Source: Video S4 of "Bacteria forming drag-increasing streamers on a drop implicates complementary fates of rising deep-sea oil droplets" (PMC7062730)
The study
The authors pin a single crude oil micro-droplet in a microfluidic channel (100 µm deep) and pump a bacterial suspension past it, mimicking a droplet rising through microbe-rich water. They watch bacteria-droplet interactions and measure the flow and the drag on the drop.

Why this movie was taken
It is a sample high-speed sequence used for the flow measurements, recorded about 30 min after the drop (about 240 µm across) first met Pseudomonas sp. (strain P62, OD600 0.41, nutrient broth, 20 °C). Transmitted light (DIC, 20x), no fluorescence, focused at mid-channel (depth of field about 5 µm). Bacterial cells serve as flow tracers. Recorded at 1000 frames per second (1 ms per frame); playback is slowed 30 times. Mean flow speed is about 2.2 mm/s; the rear (downstream side) of the drop is at the bottom. The measurement field is about 720 x 720 µm; no scale bar or clock is visible in the frames seen. The three green arrows were added by the authors to point out bacterial clusters.

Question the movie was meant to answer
How do the bacteria and the surrounding fluid move around and behind the oil drop at this time?

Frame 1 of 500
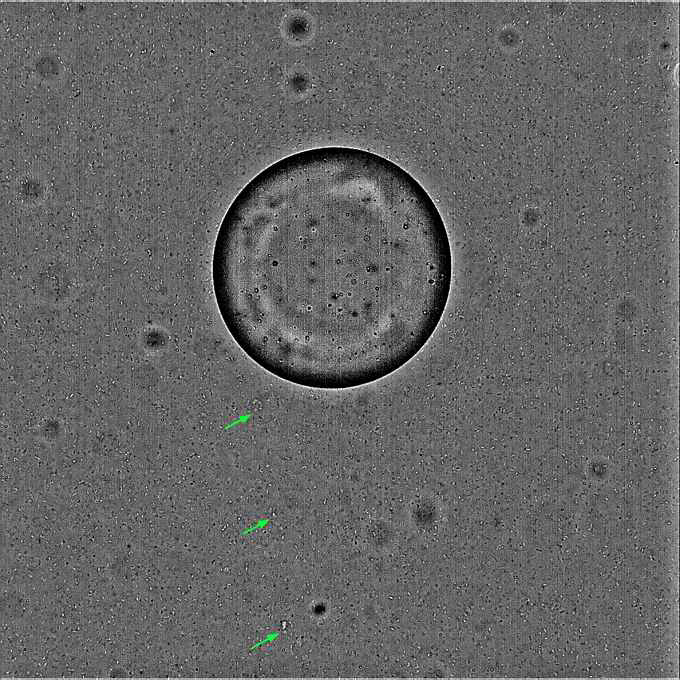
A crude oil drop pinned in the channel presents Pseudomonas with a fixed oil-water interface while suspended cells stream past. The drop is wider than the channel is deep, so it is probably flattened, and most fluid must go around its sides. At about 2.2 mm/s the flow is laminar (Reynolds number roughly 0.5) and far outpaces typical bacterial swimming of tens of µm/s. Free cells should therefore trace the fluid, moving about 2 µm per frame. In other systems, bacteria reaching an oil interface can adhere and secrete extracellular polymer (EPS), which flow can gather toward the rear and draw into streamers that add drag. The movie tests whether bacteria here still follow a simple flow around the drop or are held back.

After about 30 min of exposure, the suspension is dense with single cells, and the drop keeps a smooth, round outline with no thick biofilm at its mid-plane edge. Small bodies over the drop could be attached cells or aggregates, or inclusions in the oil. Behind it, three marked bacterial clusters form a loose row running downstream from one side of the rear. That alignment hints at a transparent EPS thread, but clusters drifting along one streamline would look the same; only their motion can tell.

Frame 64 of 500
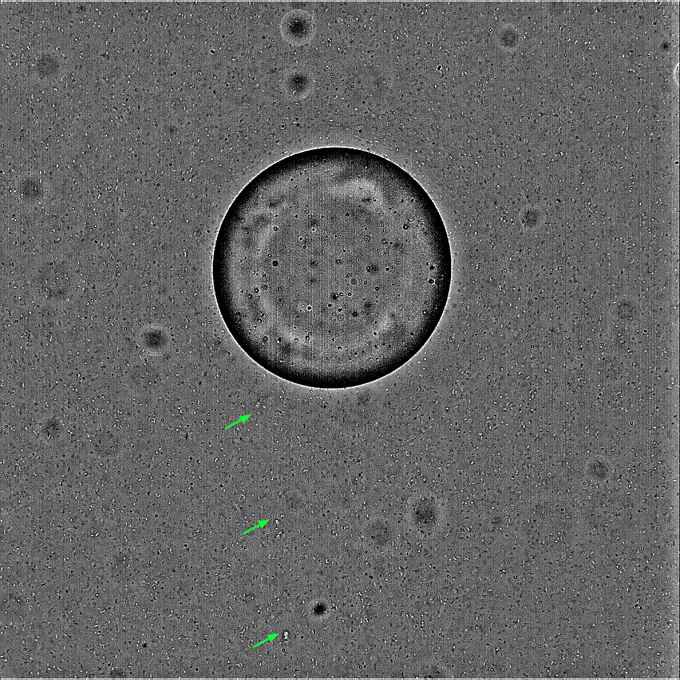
The three clusters are being held back against the flow, which favours a tether over free drift along a streamline. In these 63 ms, free cells well to the side of the drop travel about 155 µm, and even the slow fluid near the drop's rear should carry loose clusters tens of micrometres. Instead each stays beside its marker. The farthest slips about 11 µm downstream, the middle one about 8 µm and the nearest 4-5 µm, nearly all in the first 40 ms. Free cells speed up from about 2.0 to 2.7 mm/s over the first 20 ms, so the slip is probably a compliant tether stretching as drag rises.

Other, unmarked bodies are held too: a few small ones in the same row, and a second short row of about four closer to the wake's centreline, which shifts about 3 µm the same way. At least two threads therefore seem to trail from the drop. On a closely similar chip, Pseudomonas trapped along two separate transparent EPS streamers were also seen behind a drop (PMC6760120). These bodies are in focus at mid-channel, roughly 50 µm from either wall, so wall attachment is unlikely; the polymer itself is too transparent to see. The drop outline and the bodies over it stay put.

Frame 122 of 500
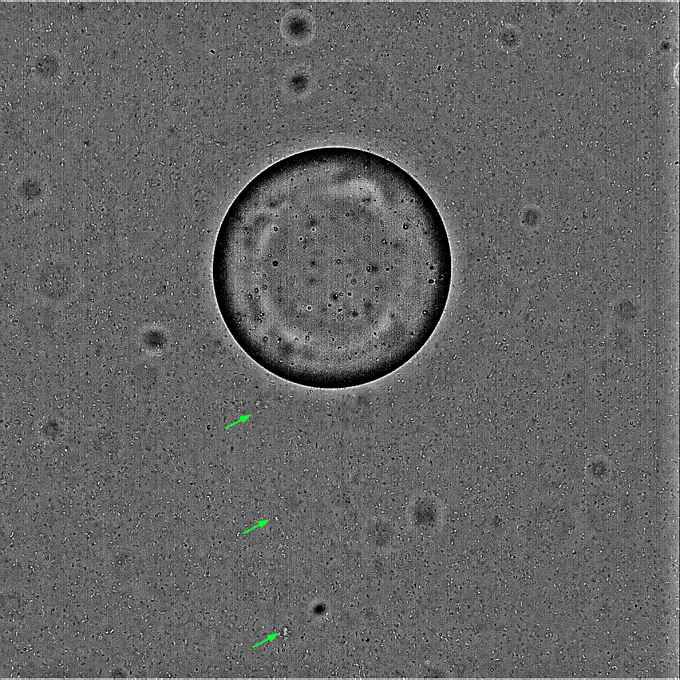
The tethered clusters recoil upstream and then start back, so the link holding them yields reversibly as its load changes. The load change can be seen: free cells to the side of the drop slow from about 2.4 to 1.1 mm/s over some 15 ms, then recover to about 2.8 mm/s. The farthest cluster begins its retreat as the flow falls, moves about 10 µm toward the drop in nearly 30 ms, and then regains about half. It turns about 12 ms after the flow minimum. The middle cluster retreats about 7-8 µm and the nearest about 4 µm, partly sideways, and the second row recoils in step by about 3 µm.

Displacement that grows with distance from the drop fits threads anchored on it. Freely suspended cells could not do this, since the retreat averages about 0.35 mm/s against flow that never reverses, well above typical bacterial swimming. The earlier slip therefore looks like elastic lengthening rather than slow detachment. An elastic EPS thread would shorten as drag halves and lengthen as drag returns, with viscosity making it lag. The dip occurs everywhere at once, upstream as well as downstream, so it comes from the flow supply, probably the pump; a closely similar chip was driven by a peristaltic pump (PMC6760120). The rim stays smooth and undeformed.

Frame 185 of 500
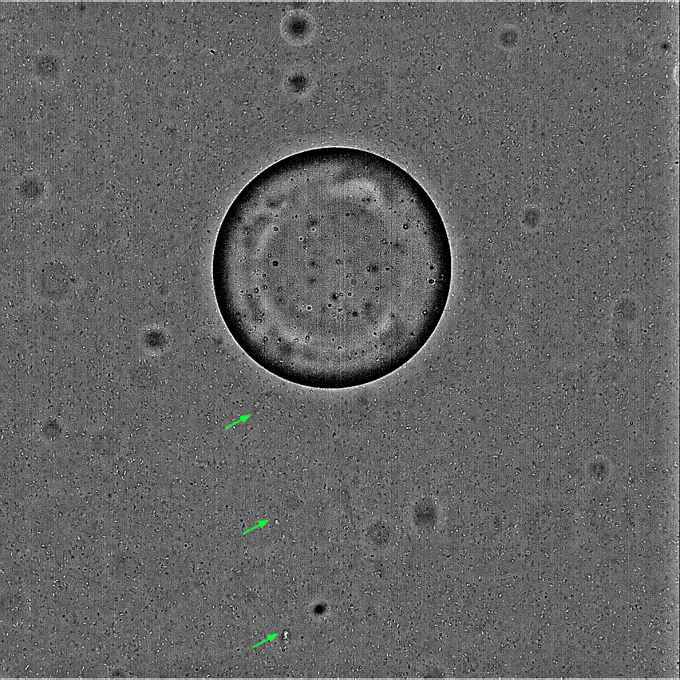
The tether lengthens to a near-steady length as drag and tension in the presumed EPS thread come back toward balance, and then begins to recoil again. In roughly the first 20 ms the farthest cluster moves another 5-6 µm downstream, the middle one about 4 µm and the nearest about 2 µm. They then hold to within about 1 µm for some 30 ms, following a small easing of the flow from 2.8 to 2.3 mm/s and back. In the last 8 ms or so the free cells slow sharply to about 1.6 mm/s, and the farthest cluster has already drawn back by about 2 µm. Free cells to the side travel about 155 µm in the interval, so the clusters remain held throughout. The full return supports reversible stretching, with no sign of detachment.

The bodies over the drop also keep their arrangement. A companion movie of a drop just after pinning shows such bodies circulating over a mobile oil surface. Their stillness here over these milliseconds could mean that adsorbed cells, polymer or surfactants have stiffened the interface, or simply that they sit where the drop contacts a wall.

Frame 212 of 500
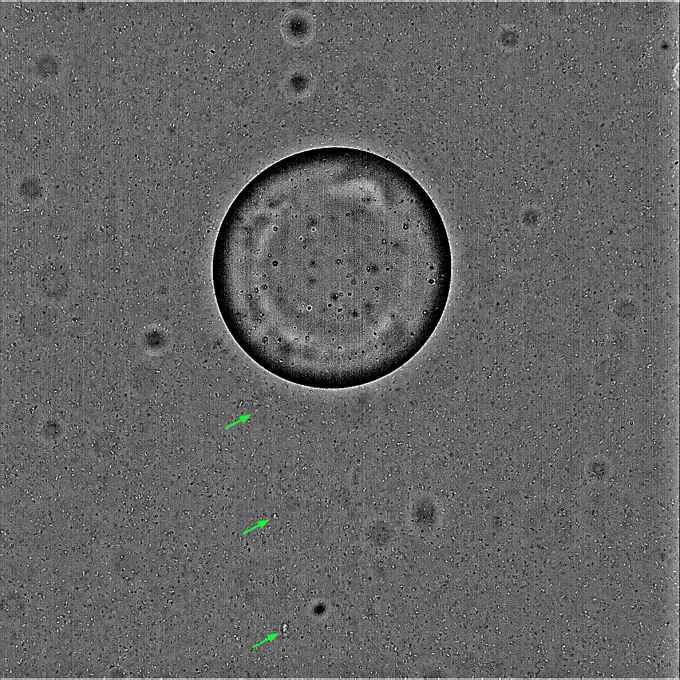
The tethered clusters recoil toward the drop again, because the drag on the presumed EPS thread has fallen once more. Free cells to the side of the drop have slowed to about 1.4 mm/s, little more than half their previous speed, and recover to about 2.2 mm/s only by the end. The farthest cluster moves upstream about 8 µm, the middle one about 6 µm and the nearest 2-3 µm, and the second row retreats about 1.5 µm. The farthest stops retreating about 10 ms after the flow minimum, so the thread lags its load.

The shortening is not even along the row: the stretch between the nearest and middle clusters contracts about 3%, and that between the middle and farthest about half as much. That is expected of a thread loaded all along its length, since tension accumulates toward the anchor and changes most there, although sideways bending near the drop could contribute. A second recoil with a second flow dip ties the movement to drag, with stored tension pulling the clusters back as it falls. Single cells still pass downstream, never reversing, and the rim remains undeformed, so any change in pull is too small to reshape the oil visibly.

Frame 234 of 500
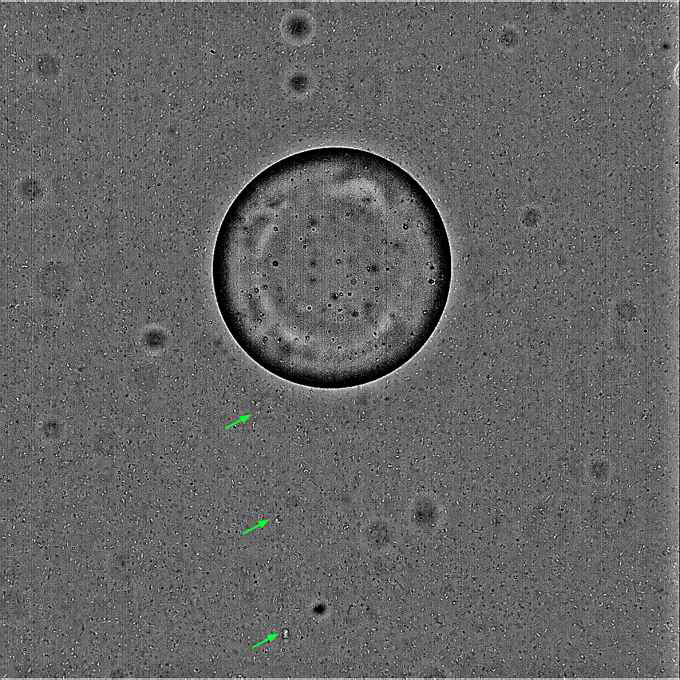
The tethered clusters are drawn downstream again as the flow recovers, so the presumed EPS thread keeps its anchorage and is stretched afresh by returning drag. Over these 22 ms the farthest cluster regains about 6 µm, the middle one about 5 µm and the nearest about 3 µm, much of it sideways. Free cells to the side speed up from about 2.2 to 2.7 mm/s and then ease slightly. Extension is again greater between the nearest and middle clusters than between the middle and farthest, as expected if tension is highest toward the anchor. The drop and fixed specks stay put, so this is not camera or stage movement.

At this scale viscosity overwhelms inertia, so a stretched thread should creep to balance rather than ring like a spring. Each reversal has followed a change in the speed of the free cells, so changing flow, and not the thread swaying into faster or slower fluid, drives it. The nearest cluster moves obliquely, along the local flow hugging the drop, which suggests that the thread runs on up the drop's flank to an anchor upstream of the rear. The rim remains round.

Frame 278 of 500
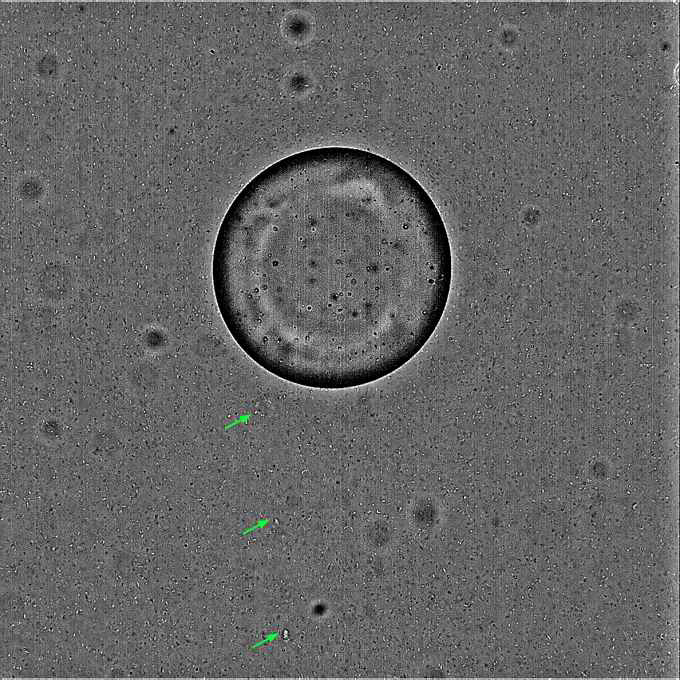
The tether is back near balance: viscous drag on the clusters and the presumed EPS thread is again roughly matched by tension. Over these 44 ms the three clusters shift by no more than about 1-2 µm, while free cells to the side travel about 100 µm. The small movements are not random. The flow eases from about 2.5 to 2.1 mm/s and returns to 2.4, and the farthest cluster creeps downstream, slips back about 1 µm and starts out again some 10 ms behind it.

This behaviour fits a thread that follows its load, with no visible yielding or detachment. As a rough guess, a micrometre-scale cluster at this flow speed would feel about 0.1 nN, whereas a fine thread over 200 µm long could feel several times that. Most of the pull passed to the drop might therefore come from the unseen polymer rather than the visible cells. The drop's rim stays round.

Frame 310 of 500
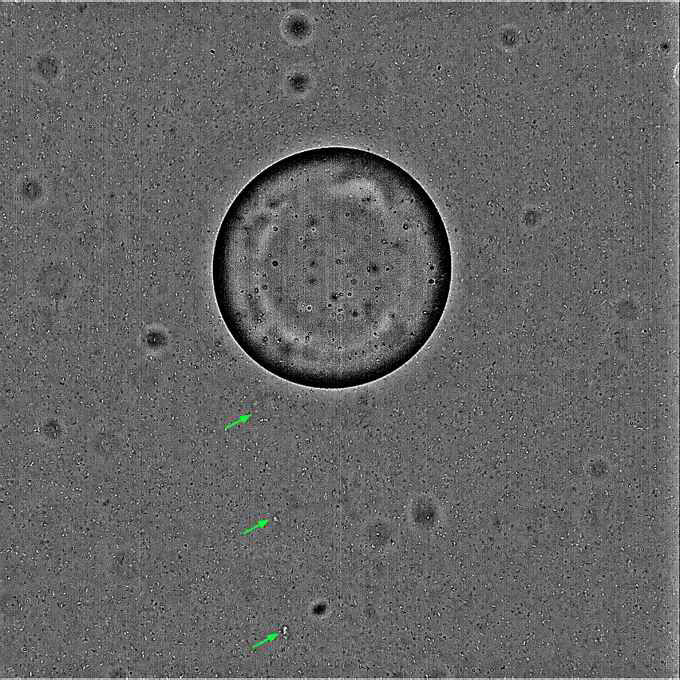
The tethered clusters begin a third recoil toward the drop as a third dip in flow takes load off the presumed EPS thread. After about 15 ms of slight lengthening, free cells to the side of the drop slow from about 2.6 to 1.15 mm/s, less than half, within some 15 ms. The farthest cluster then retreats about 6 µm in roughly 13 ms, the middle one about 4 µm and the nearest about 3 µm, largely sideways. Movement again grows with distance from the drop, but less than in proportion, so the part nearer the drop shortens more.

The three recoils start very roughly 110 ms apart, and each begins within a few milliseconds of a flow dip shared by all the fluid. That makes a pulsating supply the cause, most simply the pump, and irregular swaying unlikely. The thread is passively reporting changes in load. The fluid slows but does not stop or reverse, and the drop's rim stays round and fixed. The retreat is therefore the tether's, not the drop's.

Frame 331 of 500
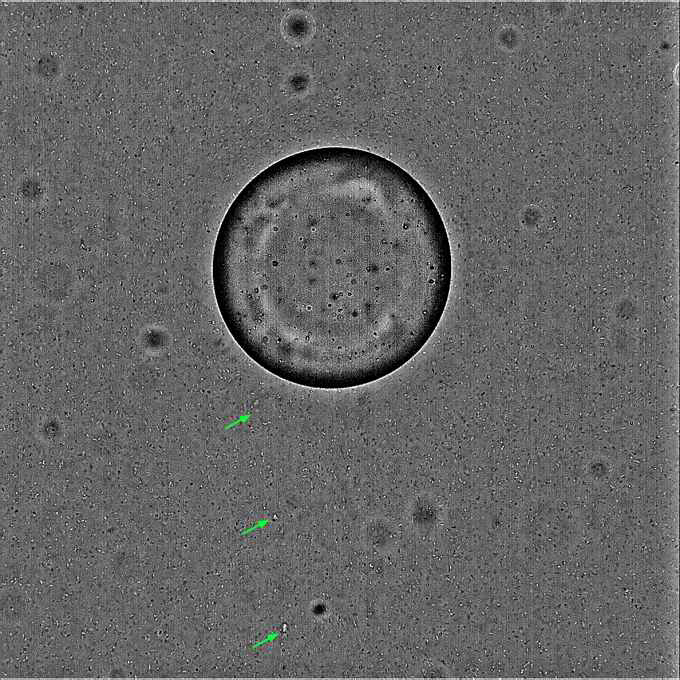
The presumed EPS thread completes its third recoil and turns, while the drag on it is already recovering. Free cells to the side of the drop speed up from about 1.2 to 2.4 mm/s over these 21 ms, yet the farthest cluster keeps retreating for about 13 ms, by another 3 µm or so, before starting back by somewhat less than 1 µm. The middle cluster follows the same course over about 2 µm, and the nearest over less than 1 µm.

From its start, this recoil totals about 9 µm for the farthest cluster, 7 µm for the middle one and nearly 3 µm along the flow for the nearest, close to the earlier recoils. A similar response to a similar dip suggests a thread that is not visibly weakening. Continued shortening while the flow is rising is what overdamped elastic relaxation predicts: until drag again exceeds the remaining tension, the clusters still move toward the drop. Free cells cover about 37 µm downstream, and the rim stays fixed.

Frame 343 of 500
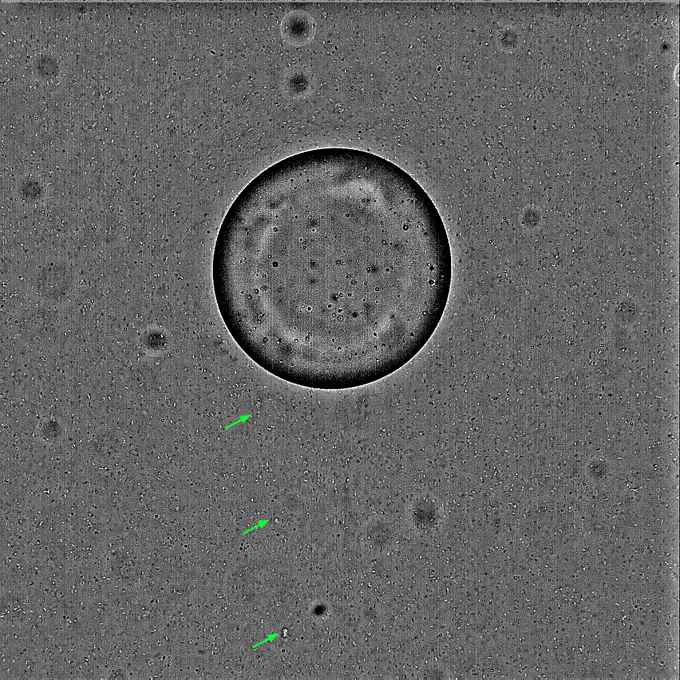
The presumed EPS thread lengthens as the returned flow overtakes its tension. Over 12 ms the farthest cluster moves about 5 µm downstream, the middle one about 3-4 µm and the nearest about 2 µm, partly sideways, and the second row moves about 1-2 µm with them. More than half of the third recoil is already undone. Free cells to the side of the drop speed up from about 2.4 to 2.9 mm/s and travel about 33 µm.

The farthest cluster averages about 0.4 mm/s, well below the fluid around it, so the thread still restrains it as it pays out. This re-extension follows the previous one by a little over 100 ms, as the flow dips do, which supports a recurring change in load and leaves little need for rhythmic swaying. The anchorage shows no sign of failing, and the drop's rim stays fixed.

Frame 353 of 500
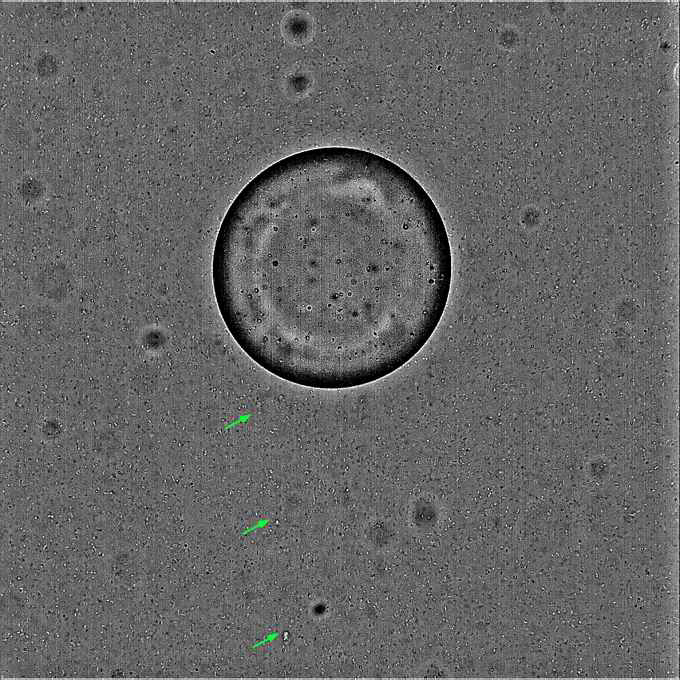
The returning drag keeps stretching the presumed EPS thread, so the third recoil is now essentially undone. Over these 10 ms the farthest cluster moves about 3-4 µm further downstream, the middle one about 2-3 µm and the nearest about 1 µm. Added to the previous movement, the farthest cluster has regained the roughly 9 µm it lost, which argues against slippage at the anchorage during this recoil. It is still moving, so balance has not yet been reached.

The farthest cluster slows across the interval, from about 0.4 to 0.3 mm/s, although free cells to the side hold a nearly constant 2.8-2.9 mm/s and travel about 29 µm. With the flow steady, the slowing is best explained by tension rising toward the drag, as in overdamped stretching. The drop's rim and the bodies over it stay fixed, so the extension belongs to the tether.

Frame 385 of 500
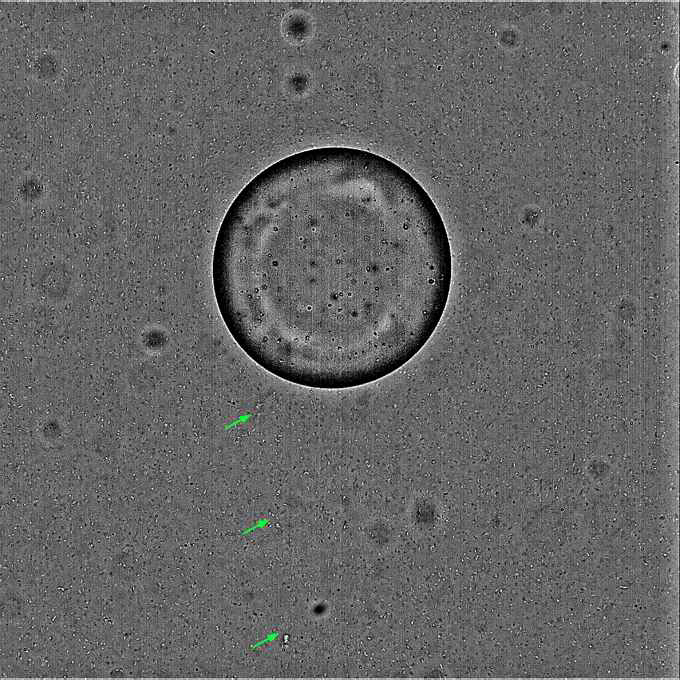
The presumed EPS thread creeps out toward balance under a stronger flow than in the previous rest. Over these 32 ms the farthest and middle clusters each move about 3 µm further downstream and the nearest about 1 µm, fast at first and then slowly. Free cells to the side of the drop average about 2.6 mm/s, compared with about 2.3 mm/s in the rest before the third recoil, and travel about 84 µm, so the thread is holding its clusters in a continuing flow.

The farthest cluster now lies about 3 µm downstream of where the third recoil began. The faster flow can account for most of that: more drag should stretch an elastic thread further. Slow creep of the polymer is not excluded, especially nearer the drop, where the middle cluster has gained as much as the farthest. The drop's rim stays round and fixed, with no sign of detachment.

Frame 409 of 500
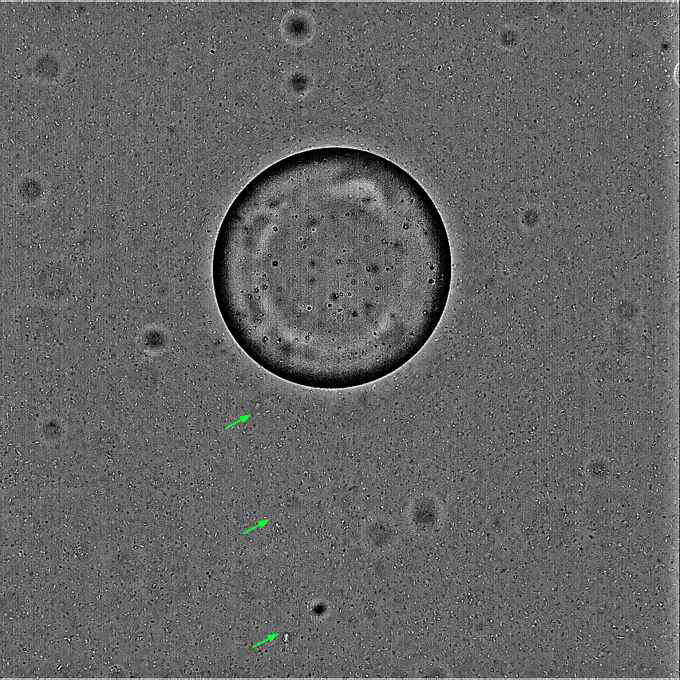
The presumed EPS thread rests near balance for some 15 ms, and then a fourth flow dip starts to unload it. At first the three clusters creep downstream by about 1 µm or less while free cells to the side of the drop pass at 2.6-2.7 mm/s. In the last 9 ms those cells slow to about 1.7 mm/s, and the farthest cluster draws back about 2 µm, leaving it about 1 µm upstream overall. The middle and nearest clusters turn back at the same time, so this small net shift is the start of a fourth recoil.

It comes about 105 ms after the third began, as the earlier spacing predicted, and again with the fluid slowing everywhere. Free cells travel about 58 µm in the interval and do not reverse. The slow creep before the turn fits a thread still settling under the stronger recent flow, so continuing yield of the polymer is not needed to explain it. The drop's rim and the bodies over it stay fixed.

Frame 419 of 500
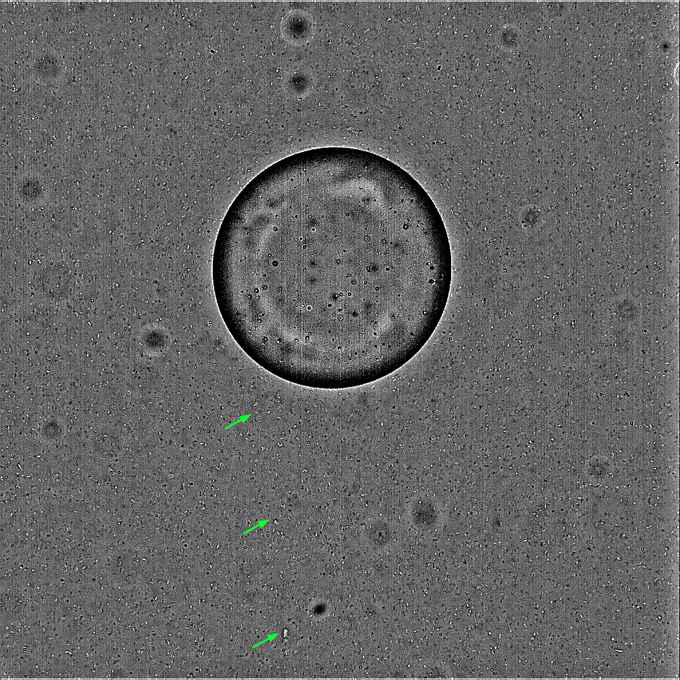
The fourth recoil gathers speed, with tension in the presumed EPS thread now well above the reduced drag. Over these 10 ms the farthest cluster retreats about 5 µm, fairly steadily, the middle one about 3 µm, and the nearest about 2 µm, partly sideways. The second row retreats with them by 1-2 µm, so both threads respond to the same change. Free cells to the side of the drop pass through a minimum of about 1.4 mm/s, roughly half their speed before the dip, and travel only about 15 µm.

Four recoils, each with its own dip in flow and spaced a little over 100 ms apart, make a periodic load near 9 Hz the clear cause; pump pulsation is its likeliest source. Single cells still move downstream throughout, and the drop's rim stays fixed, so the shortening is the tether's. The anchorage still holds.

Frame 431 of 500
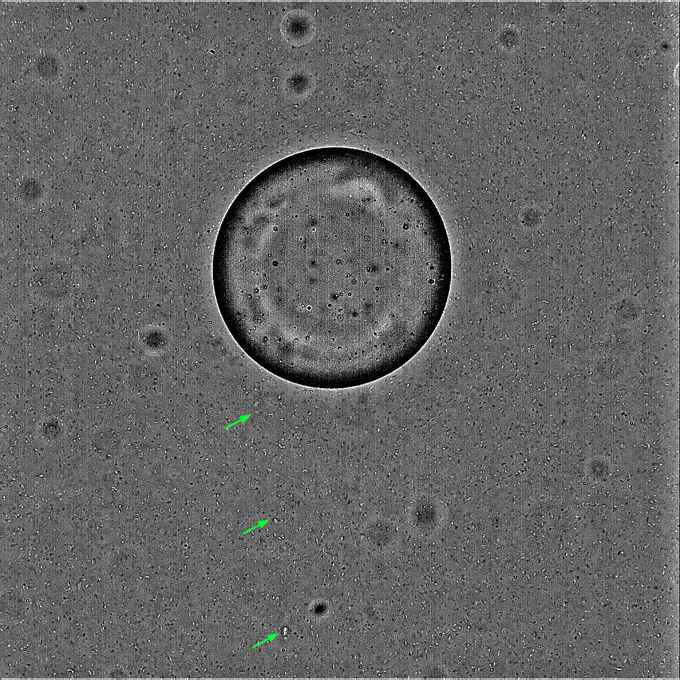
The fourth recoil slows and reaches its turning point, while the drag on the presumed EPS thread is already rising. Over these 12 ms the farthest cluster retreats only about 2 µm more, the middle one about 1 µm and the nearest less than 1 µm, and all are almost still by the end. Free cells to the side of the drop meanwhile speed up from about 1.4 to 2.4 mm/s and travel about 23 µm. The clusters turn about 12 ms after the flow minimum, as they did before.

This recoil totals about 8-9 µm for the farthest cluster, 6 µm for the middle one and nearly 3 µm along the flow for the nearest, slightly smaller than the first three but in a dip that was also slightly shallower than the first and third. A similar response each time fits a thread with stable stiffness and anchorage. Because the flow has been rising while the clusters still retreat, the delay reflects overdamped relaxation and not merely drag levelling off. The drop's rim stays round and fixed.

